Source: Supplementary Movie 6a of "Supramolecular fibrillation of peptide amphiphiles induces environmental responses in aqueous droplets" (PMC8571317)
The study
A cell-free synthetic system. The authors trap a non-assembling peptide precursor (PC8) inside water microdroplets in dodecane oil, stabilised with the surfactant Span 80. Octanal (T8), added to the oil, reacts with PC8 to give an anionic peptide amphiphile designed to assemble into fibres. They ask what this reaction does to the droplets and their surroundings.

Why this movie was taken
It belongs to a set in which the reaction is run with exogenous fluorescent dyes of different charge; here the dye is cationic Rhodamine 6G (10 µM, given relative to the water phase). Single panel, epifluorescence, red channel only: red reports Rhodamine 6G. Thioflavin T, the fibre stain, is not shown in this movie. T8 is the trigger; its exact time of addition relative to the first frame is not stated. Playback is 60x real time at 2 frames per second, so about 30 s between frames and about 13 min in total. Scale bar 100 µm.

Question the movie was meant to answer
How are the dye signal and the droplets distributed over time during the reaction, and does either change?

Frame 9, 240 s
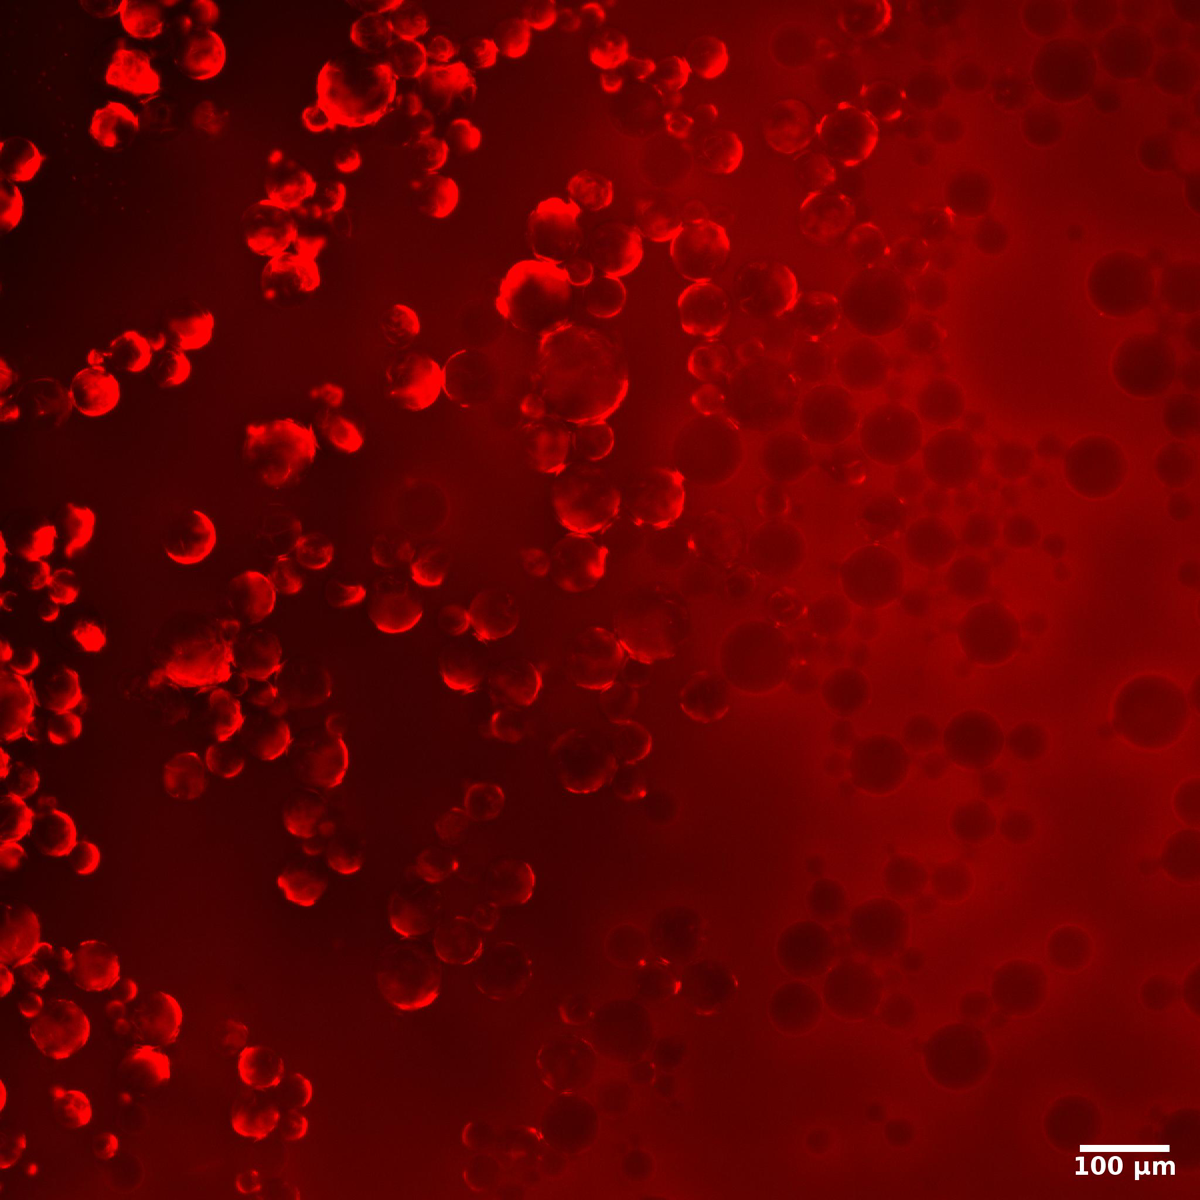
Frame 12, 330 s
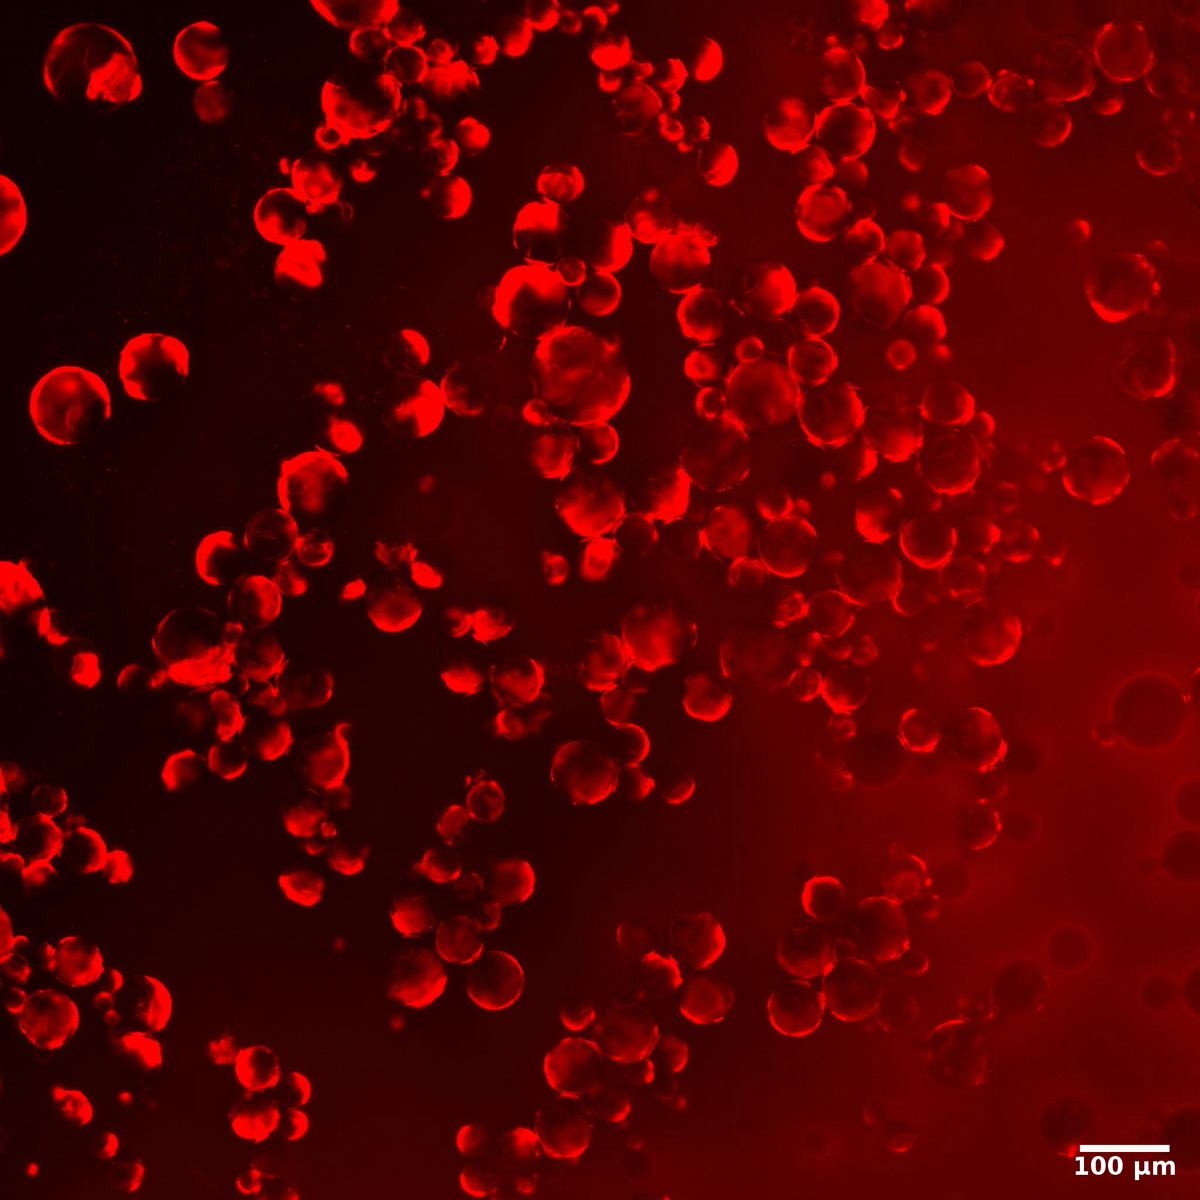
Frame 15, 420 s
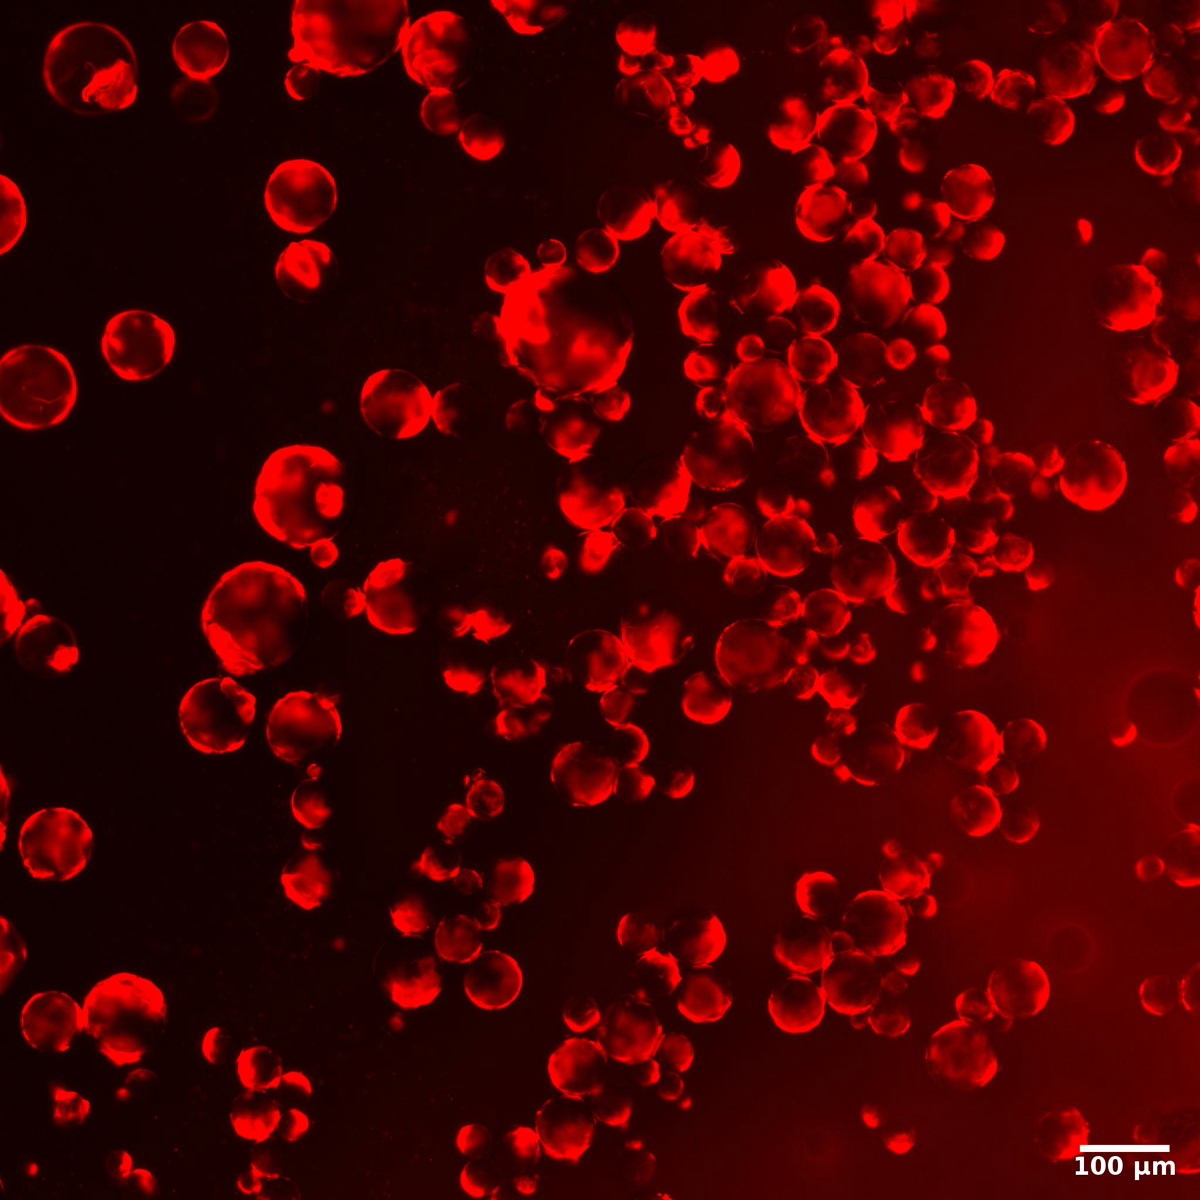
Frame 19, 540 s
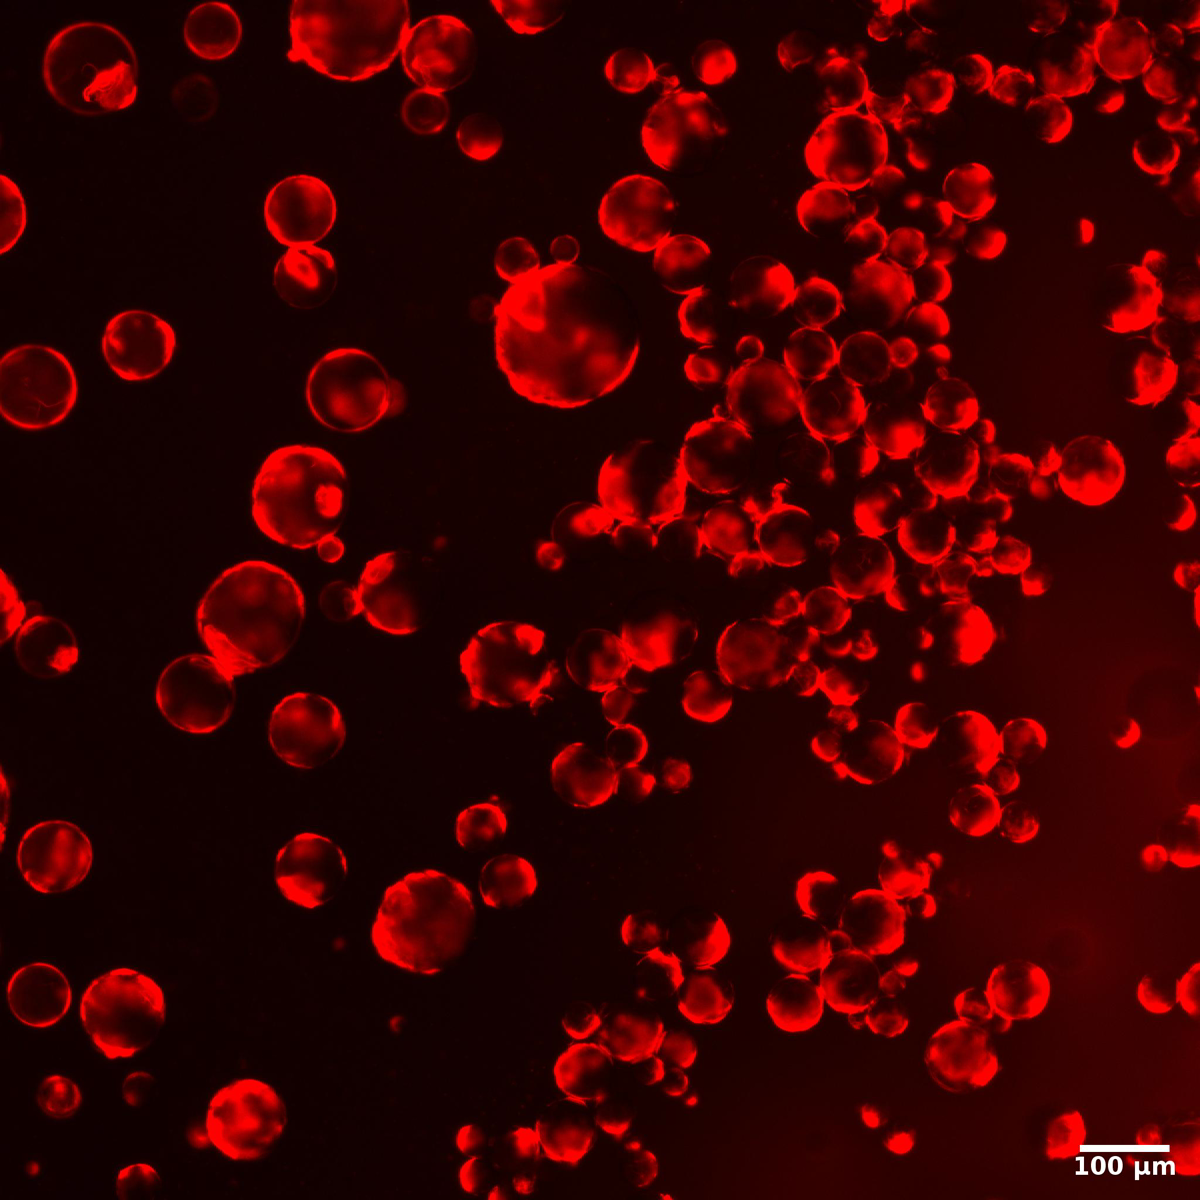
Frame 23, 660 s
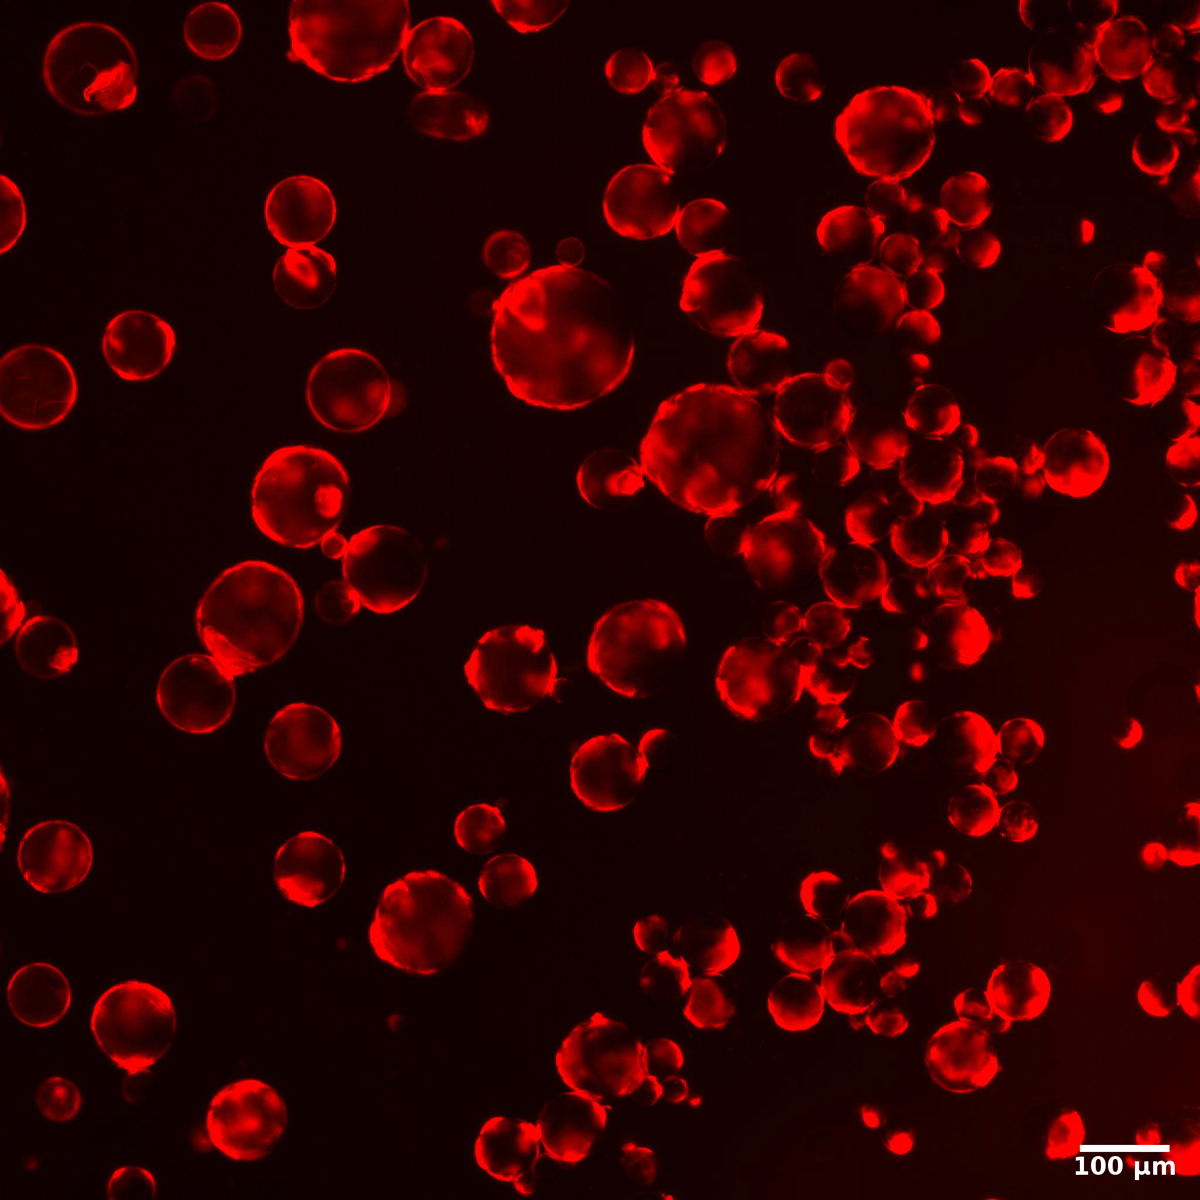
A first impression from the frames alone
A partner droplet seems to drain slowly into its neighbour over minutes. Seen: the dim partner joined at a dye-rich contact dwindles from a crescent-edged droplet (390-450 s) to a small remnant (480-510 s), then a faint bump by 540 s. Over the same frames the capped droplet enlarges, by eye about 75 to 90 µm, and its cap becomes an even rim. By rough estimate the gain is about the volume of the lost partner. Other mergers here complete between two frames, whereas this one appears to take several. Inference: a pore or product-lined neck may have opened without growing, letting Laplace pressure empty the smaller droplet through a film that resists opening. That would be a third outcome besides full fusion and a locked contact. Alternatives are that the partner slid beneath its neighbour, lost contrast as the oil darkened, or that the growth came from other small neighbours.

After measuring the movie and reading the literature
Shrinking droplet is late fusion, not slow drainage
A droplet that seemed to drain slowly into its neighbour kept its size for minutes while only its bright edge faded, and then mostly disappeared within about one minute as the neighbour grew in two jumps, most simply read as ordinary, perhaps incomplete, fusion.

The proposal was that a dim droplet drains over minutes through a pore into its dye-capped neighbour. It rests on 1 pair in 1 movie. Three tests it needs cannot be run here: a z-stack, faster sampling and a water tracer. The tests that could be run, size of each droplet over time and volume balance, went against it.

I found the pair in the upper left. The capped droplet is 81-82 µm across from 390 to 480 s. Over the same period and up to 510 s its partner stays near 60-64 µm, and small starting guesses do not change this. What fades is the bright crescent. In Movie 6b one droplet shows its stained fibre mass contracting to a wedge inside an unchanged outline, a ready explanation for such fading, though not one tested on this pair, whose fibres are unstained. The first growth step, before 390 s, belongs to another droplet merging from above, and there the volumes balance (279 against 281 pl).

The real change comes late. The capped droplet jumps from 82 to 90 µm between 480 and 510 s, to 97 µm by 540 s, and then stops. The partner becomes a blurred 44-49 µm disc by 540 s. An isolated droplet shows no such step. But the budget does not close: the gain is about 196 pl, more than the 99-138 pl the partner held, and the first jump comes with no measured partner loss. Flattening, an unseen droplet or fit error of about 10% may contribute.

The simplest reading is contact that gave way late, with fusion finished or arrested within two frames. Partial fusion leaving a fibre-rich lobe is possible, as is an out-of-focus partner. Two other bridged contacts do not empty over minutes, but one large droplet drifts down about 9% without filling its partner, and the small droplet of the other pair may lose a little. A slow leak below my detection limit is therefore not excluded.

The source paper already reports fusion and fibre-rich contacts in this system. Nearest outside work opened is PMC12636018, on arrested coalescence of solid-filled drops. Nothing remains new for slow drainage; the residue is one ordinary, incompletely resolved fusion.

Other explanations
(a) Partner moved above or below, with growth from an unseen third droplet or from flattening: about 20%. For: outlines overlap about 20 px at 510 s, partner edge blurred, main rim continuous, excess volume. Against: a 58-65 µm droplet becomes a 44-49 µm disc, so it lost liquid or is another object; no third droplet visible.
(b) Minute-scale Laplace drainage through a neck, as proposed: about 5%. For: bright neck, the intermediate 510 s frame. Against: both sizes flat over 390-480 s. A small leak below the roughly 10-25% detection limit is not excluded.
(c) Display or focus artefact as cause of the growth: about 5%. Against: an isolated droplet shows no step at 480-570 s. A local focus effect on this pair is not fully excluded.
The two-step partial fusion that then arrests is a sub-form of the best reading, about 20%.

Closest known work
PMC8571317 (source, opened by passages): same system; fusion promoted by fibres and Rhodamine 6G, no single-event kinetics.
PMC12636018 (opened by passages): nearest outside paper; drops with solid-like interiors stay in contact, merge partly and arrest, or merge fully. Same outcome class; differs in silica or wax filling and in shear.
PMC5474033, PMC6005886, PMC9476866, PMC11736840: search openings only, not opened; elastic films and limited or arrested coalescence.
Left as new: nothing for slow drainage; at most one unproved example of partial fusion in peptide-fibre droplets.

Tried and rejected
Field-wide focus, scale or drift: rejected. Repeated frames: rejected; the most similar pair before the event (420-450 s) still differs by 6 grey levels. Visible third droplet: none seen. Early control fits and control rows of a check used wrong positions and are discarded; a check and 39 replace them.
Measurements against my reading: budget excess; intermediate 510 s frame; in bridged pair 1 the larger droplet drifts from 931 (882-951) to 850 (827-877) pl at 480-720 s while its partner goes 398 to 405 pl, so it does not feed its partner; in bridged pair 2 the small droplet reads 18 pl at 420 s and 14 (14-17) at 660 s, with overlapping spreads, beside 820 to 847 pl in the large one. A slow loss from that small droplet cannot be excluded.
Dye-sum transfer: untestable because caps saturate and signal falls. Six searches (27, 28, 30-32, 38) found no minute-scale drainage between fibre-bridged water droplets; a limited search.

